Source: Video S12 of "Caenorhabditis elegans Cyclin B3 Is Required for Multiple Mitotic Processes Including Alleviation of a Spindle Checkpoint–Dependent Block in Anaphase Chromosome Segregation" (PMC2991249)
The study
The authors deplete CYB-3, a B-type cyclin, by feeding worms bacteria that express double-stranded RNA, and film fertilised oocytes and one-cell embryos to test what this cyclin does in cell division. They combine this with depletion of other proteins.

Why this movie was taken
It is one of a set in which CYB-3 is depleted together with a component of the spindle assembly checkpoint, here BUB-1. The movie follows the first mitosis of a one-cell embryo from a cyb-3+bub-1(RNAi) hermaphrodite of strain OD57. Red is mCherry::histone H2B (chromosomes); green is GFP::alpha-tubulin (microtubules). Single panel, both colours merged; parts of neighbouring embryos are visible at the left. Embryos were cut from the mother, mounted on agarose pads and imaged by spinning disk confocal; the methods give 30 s between images and 1 µm z-sections. No clock or scale bar is printed.

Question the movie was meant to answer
How do the chromosomes and the spindle behave during the first mitosis when CYB-3 and BUB-1 are both depleted?

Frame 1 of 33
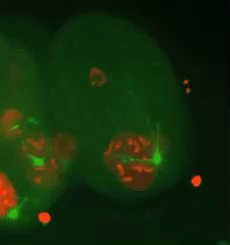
The one-cell worm embryo is preparing for its first mitosis, and its maternal and paternal chromosomes are still in separate pronuclei. Normally the pronuclei meet, centre and rotate with the sperm-derived centrosomes. Their envelopes then open, and kinetochores on the holocentric chromosomes bind microtubules along their length. Cyclin-CDK activity drives entry, while the spindle checkpoint holds back anaphase until attachment is adequate. Depleting CYB-3 with BUB-1 asks what this cyclin contributes when the checkpoint is compromised. BUB-1 also works at kinetochores, so defects need not come from checkpoint loss alone.

Here mCherry::H2B marks condensed, rod-like chromosomes scattered inside two abutting rounded compartments, each with a diffuse histone haze. That retained haze suggests the envelopes are still largely closed, so this is probably late prophase. GFP::tubulin shows one strong centrosomal aster where the pronuclei meet, and microtubules running along the groove between them. The second centrosome is not clear; the weaker tubulin patch in the groove could be part of it. The pronuclei lie near one end, presumably posterior, so they have met but not centred. A small separate ring of chromatin overlaps the far half of the embryo; this view cannot tell whether it lies in the cytoplasm, as leftover maternal chromatin would, or over the embryo, as a polar body or loose material would.

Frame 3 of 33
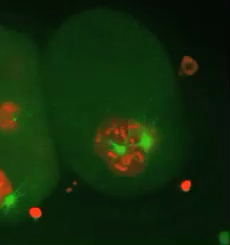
The embryo is still moving toward mitosis: both centrosomes now concentrate GFP::tubulin strongly. The weak patch in the groove has become a compact focus with short microtubules, resolving the second centrosome, and the aster at the pronuclear edge has thickened. This fits centrosome maturation, in which pericentriolar material expands and nucleates more microtubules as mitotic kinases rise; some of the sudden gain could come from the groove centrosome entering focus. CYB-3 and BUB-1 depletion has evidently not blocked chromosome condensation or bipolar centrosome separation.

The chromosomes remain separate rods, unaligned, in both pronuclei. The histone haze has not dimmed in either one, so the envelopes are probably still closed; the blurred, tubulin-tinged edge beside the outer aster fits microtubules lying over a pronuclear lobe rather than entering it. The centrosome pair still lies across the embryo near one end, with little net centring or rotation.

The chromatin ring now lies outside the embryo, so it was probably loose material overlying it, not chromatin left in the cytoplasm.

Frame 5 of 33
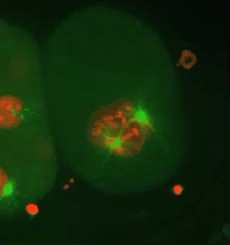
The embryo is now centring and rotating its pronuclei and centrosomes, as a wild-type embryo does before metaphase. The complex has advanced from the presumed posterior toward the middle, more than the slight drift of the surroundings explains. The centrosome axis, still transverse one frame ago, has swung obliquely toward the embryo's long axis. In other work, dynein pulling on astral microtubules drives these movements, and the asters here extend longer microtubules into the cytoplasm. The centrosomes also lie farther apart, though tilting into the imaging plane could add to that.

GFP::tubulin now spreads from the inner centrosome among nearby chromosomes, and the groove between pronuclei is harder to follow. These microtubules probably run in the groove or over the pronuclei rather than inside them, because the H2B haze is as strong as before and the nuclear barrier therefore still holds. The chromosomes remain condensed, scattered rods with no plate, as expected in late prophase and no evidence of failed alignment.

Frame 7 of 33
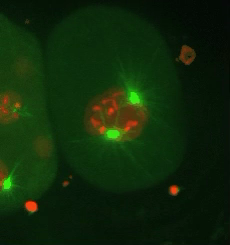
The embryo continues to centre and rotate its pronuclei while its centrosomes enlarge into spindle poles. The complex has moved further toward the middle, and the centrosome axis is closer to the long axis but still oblique. Denser asters send microtubules far toward the cortex, giving dynein more to pull on. The posterior centrosome, previously overlapping the chromosomes, now sits at the pronuclear edge, so the two poles flank the chromatin.

Two thin GFP::tubulin tracks run inward from the posterior pole. They could be bundles along the pronuclear boundary or early spindle microtubules. A chromosome-free, tubulin-poor region within one pronucleus suggests that its barrier still holds, and the H2B haze is nearly as strong as two frames earlier. A nucleus in the neighbouring embryo, by contrast, loses its haze abruptly and shows bare rods beside a tubulin focus, so that embryo is entering its own mitosis; it shows what barrier loss looks like, and this embryo has not reached it.

The chromosomes look shorter and more clumped, probably from further condensation or end-on views. They remain dispersed with no plate, consistent with late prophase.

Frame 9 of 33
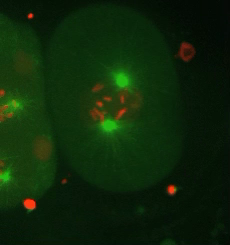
The embryo now breaks down its nuclear permeability barriers and enters prometaphase. The H2B haze filled both pronuclei until just before this frame, then mostly vanished, as unincorporated histone would when it diffuses into the cytoplasm through opened pores and envelope. Rounded H2B-containing bodies in the neighbour keep their haze, arguing against simple bleaching. Some signal lingers along one pronuclear edge, from incomplete clearance or from chromosomes out of focus; in wild-type embryos, envelope remnants commonly persist into metaphase.

The centrosomes have nearly completed rotation onto the long axis, close to mid-embryo, and moved apart slightly. CYB-3 and BUB-1 depletion therefore has not prevented mitotic entry or spindle orientation. Microtubules can now reach kinetochores, but no clear spindle fibres bridge the poles. The chromosomes remain separate, variably oriented rods, some beside the posterior pole; with the barrier only just lost, this is not yet a congression failure.

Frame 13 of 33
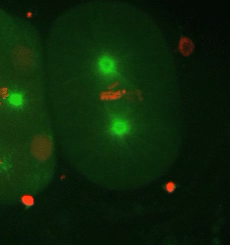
The embryo has moved from prometaphase into congression: its scattered chromosomes have gathered into a band across the spindle midzone. They first lay in two groups on opposite sides of the spindle axis, one sharp and one faint because it was out of focus, probably the two parental sets still apart. The groups then met across the spindle and compacted, probably through kinetochore attachment and polar ejection forces. Enough attachment therefore remains after CYB-3 and BUB-1 depletion to form a near-plate. Alignment is incomplete, because one rod lies off the band on the anterior side and rods lay off its posterior side just before; this could be late congression or faulty attachment.

The poles have moved steadily apart by about a third, and the spindle axis has swung slightly past the long axis. GFP::tubulin now surrounds hollow centrosomes, as expected when pericentriolar material expands, but fibres toward the chromosomes remain faint. The plate's closely parallel rods could be resolved sisters or neighbouring chromosomes, and no anaphase separation is visible.

The faint H2B patch beside the band contains rod-like shapes, so part of the second group is still outside the focal plane.

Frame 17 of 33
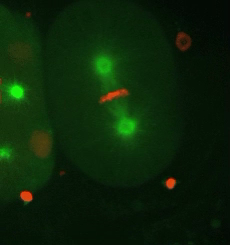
The embryo has completed congression and reached metaphase: its chromosomes now form one thin, compact plate perpendicular to the spindle axis. The outlying rods joined first, including the faint ones beside the band, which supports reading that patch as chromosomes. The thick, ragged group then flattened abruptly just before this frame. GFP::tubulin now fills both half-spindles, probably as kinetochore fibres accumulate and balance pulling on paired sisters.

The frame 13 outliers were therefore late congression, not lasting failed attachment. RNAi against CYB-3 and BUB-1 has not blocked alignment in this plane, though a good plate does not exclude merotelic attachments. Congression has been slow: at 30 s per frame the compact plate comes about 4 minutes after envelope breakdown, against about 2 in the control embryo. BUB-1 depletion alone delays congression in other work (PMC6303103), but CYB-3 loss could also contribute.

Pole separation has nearly stopped, as expected when cohered sisters resist outward forces. The spindle axis rocks slightly, with no lasting shift toward the presumed posterior. There is still no sister separation, whereas wild-type embryos start anaphase 2–3 minutes after breakdown (PMC3411242, PMC6303103), so a delay is possible.

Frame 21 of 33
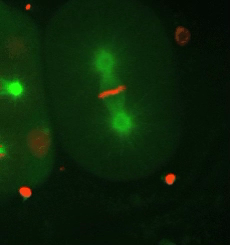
The embryo is holding at metaphase: sister chromatids remain together in one compact plate midway between the poles, and nothing suggests anaphase. Pole separation is unchanged within error, as expected if cohesion still resists outward pulling, since spindle elongation normally accompanies sister separation. If each frame is 30 s, about 6 minutes have passed since envelope breakdown, so the delay suspected at frame 17 now looks real. With BUB-1 depleted, a checkpoint arrest would be expected to be weakened. Yet BUB-1 also promotes anaphase by activating Cdc20, and its loss alone moves onset from about 140 s to about 200 s after breakdown (PMC6303103). That is too little to explain this hold. The rest could reflect insufficient APC/C or separase activation without CYB-3, or residual checkpoint signalling; this movie cannot separate these.

The spindle itself is not static. GFP::tubulin has built up in both half-spindles, which now reach the plate as better-defined cones, probably from denser kinetochore fibres. The spindle axis swings back slightly toward the long axis. Allowing for embryo drift, the spindle has made no sustained posterior advance since the chromosomes gathered.

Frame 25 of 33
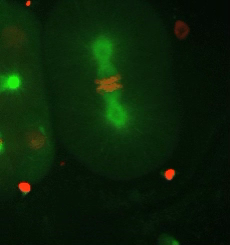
The embryo has started anaphase: sister chromatids are coming apart after a prolonged metaphase. The H2B plate thickened slightly, then split abruptly just before this frame into two parallel, ragged bands, one facing each pole. This points to cohesin cleavage by separase after APC/C activation. Tilting could broaden a plate, but would not readily produce the partial gap between the bands. Chromatin still links them, either because separation is incomplete or because lagging or merotelic chromatids lie between.

The poles part as the sisters do: pole spacing grows by about 6%, roughly the same distance as the new gap between the bands, and the combined distance from bands to poles does not shorten. Outward pulling on the poles therefore probably carries the sisters from the start, once cohesion no longer resists it.

At 30 s per frame, onset comes roughly 8 minutes after envelope breakdown, confirming the delay but showing that the metaphase hold was not permanent. In other work CYB-3 depletion alone blocks anaphase persistently (PMC3411242), so separation here fits relief of that block by BUB-1 depletion.

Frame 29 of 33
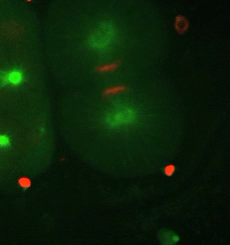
The embryo has carried sister separation into late anaphase, mainly by anaphase B. The two H2B-labelled sister sets move more than three times farther apart, and the poles part by about a fifth. The extra distance between the sets nearly matches that between the poles, while each set stays about equally far from its centrosome. Spindle elongation therefore accounts for most of the movement, about four-fifths of it, as it did when the sisters first parted.

The sets are now thin, parallel bars with no visible bridge, so the earlier link was mostly incomplete separation, at least in this plane.

Both centrosomes swell into hollow GFP::tubulin rings, and one stretches across the spindle axis. In wild-type embryos, cortical dynein pulls apart the pericentriolar material at this stage. GFP::tubulin also fades from the half-spindles, consistent with microtubule disassembly during mitotic exit.

The cell outline indents between the sister sets, indicating early cleavage furrowing. Doubly depleted embryos can thus segregate chromosomes, although late.

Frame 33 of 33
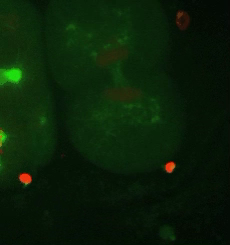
The embryo is leaving mitosis: it takes apart its spindle poles, decondenses its chromosomes and begins dividing. The pericentriolar material flattens, then breaks into scattered GFP::tubulin puncta as long astral microtubules disappear. In wild-type embryos, cortical pulling tears it apart similarly as mitotic kinase activity falls. The neighbour keeps bright, compact poles, so bleaching cannot explain this loss.

Midzone microtubules appear between the sister sets and narrow into a bundle, probably through antiparallel bundling, helped by the deepening furrow. The furrow is not visibly complete.

The sister sets move about two-thirds farther apart, but the poles part little before fragmenting; chromatin therefore approaches the pole remnants, unlike in frame 29. H2B broadens and dims as chromatin decondenses, probably into reforming nuclei still flattened across the axis. With no visible bridge, CYB-3 and BUB-1 co-depletion permits late but apparently complete separation in this plane; whether BUB-1 loss relieves a CYB-3 arrest needs the single-depletion comparison.

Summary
Pronuclei bring maternal and paternal chromosomes together, paired centrosomes build a spindle around them, and loss of cohesion lets anaphase begin. At 30 s per frame, this embryo starts with condensed chromosomes in two abutting pronuclei and matures both centrosomes within about 1 min. It centres and rotates the complex by 4 min, when unincorporated H2B leaves the pronuclei and marks envelope breakdown. The chromosomes, first in two groups on opposite sides of the spindle, gather into a ragged band by 6 min and a compact plate by 8 min, about twice as long after breakdown as in the control embryo. The plate then holds for about 4 min while tubulin builds up in both half-spindles and pole spacing stays steady, probably because cohered sisters resist outward pulling. Sisters separate just before 12 min, about 8 min after envelope breakdown; the control embryo takes about 3 min. Spindle elongation carries the sisters apart from the start, and by 14 min furrowing has begun. By 16 min the poles have fragmented, midzone microtubules have bundled and chromatin is decondensing, but the furrow is not visibly complete.

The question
After CYB-3 and BUB-1 co-depletion, the embryo builds a bipolar spindle, aligns its chromosomes slowly (frames 9–17), holds metaphase (17–21), then separates its sisters (25) and moves them apart without a visible bridge (29–33). Mitotic exit and furrowing follow. The movie answers clearly what the chromosomes and spindle do in this embryo, within the visible plane. The comparison is telling: in the paper's cyb-3+control(RNAi) movie the plate is still single about 11 min after breakdown, and the chromatin never parts into two sets even as the poles fragment and the cell furrows. CYB-3 depletion alone also blocks anaphase in other work (PMC3411242). Losing BUB-1 therefore appears to lift that block, probably through the checkpoint, because co-depleting MDF-1 or SAN-1 also permits separation in the companion movies. Each is one embryo; a BUB-1 single depletion, more embryos and a measure of knockdown are still needed.

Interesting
1. The chromosomes align slowly but separate cleanly. BUB-1 depletion alone delays congression, still lets a plate form, and leaves merotelic attachments that stretch in anaphase (PMC6303103). The slow plate fits that, although the cyb-3+control embryo is also slow; the lack of bridges does not. Some BUB-1 may remain, or the long metaphase may allow attachment errors to be corrected. I am confident of the clean plate, but not of the cause. Quantifying BUB-1 at kinetochores and following all z-planes would test this.

2. Anaphase is late despite BUB-1 depletion. BUB-1 loss itself delays onset, but only to about 200 s (PMC6303103). The companion cyb-3+mdf-1 and cyb-3+san-1 embryos also wait about 6 min, so much of the delay seems to persist whichever checkpoint component is removed. That favours weak APC/C or separase activation without CYB-3 over residual checkpoint signalling; in flies cyclin B3 activates the APC/C (PMC7660922). The delay is fairly secure if the interval is 30 s; the cause is open. Following securin destruction in each double depletion would help.

3. The spindle stays near mid-embryo and the furrow forms close to halfway, whereas the control embryo furrows at about 43–46% of its length from the posterior, and the cyb-3+control and cyb-3+san-1 embryos also divide unequally. CYB-3 loss alone therefore does not explain the symmetry. Cortical pulling may be weak or poorly polarised in this embryo, even though the poles flatten and fragment. Confidence is moderate to low, because the anterior end leaves the frame, polarity is inferred and this is one embryo. Imaging PAR-2 and GPR-1/2, and severing spindles by laser, would test this.

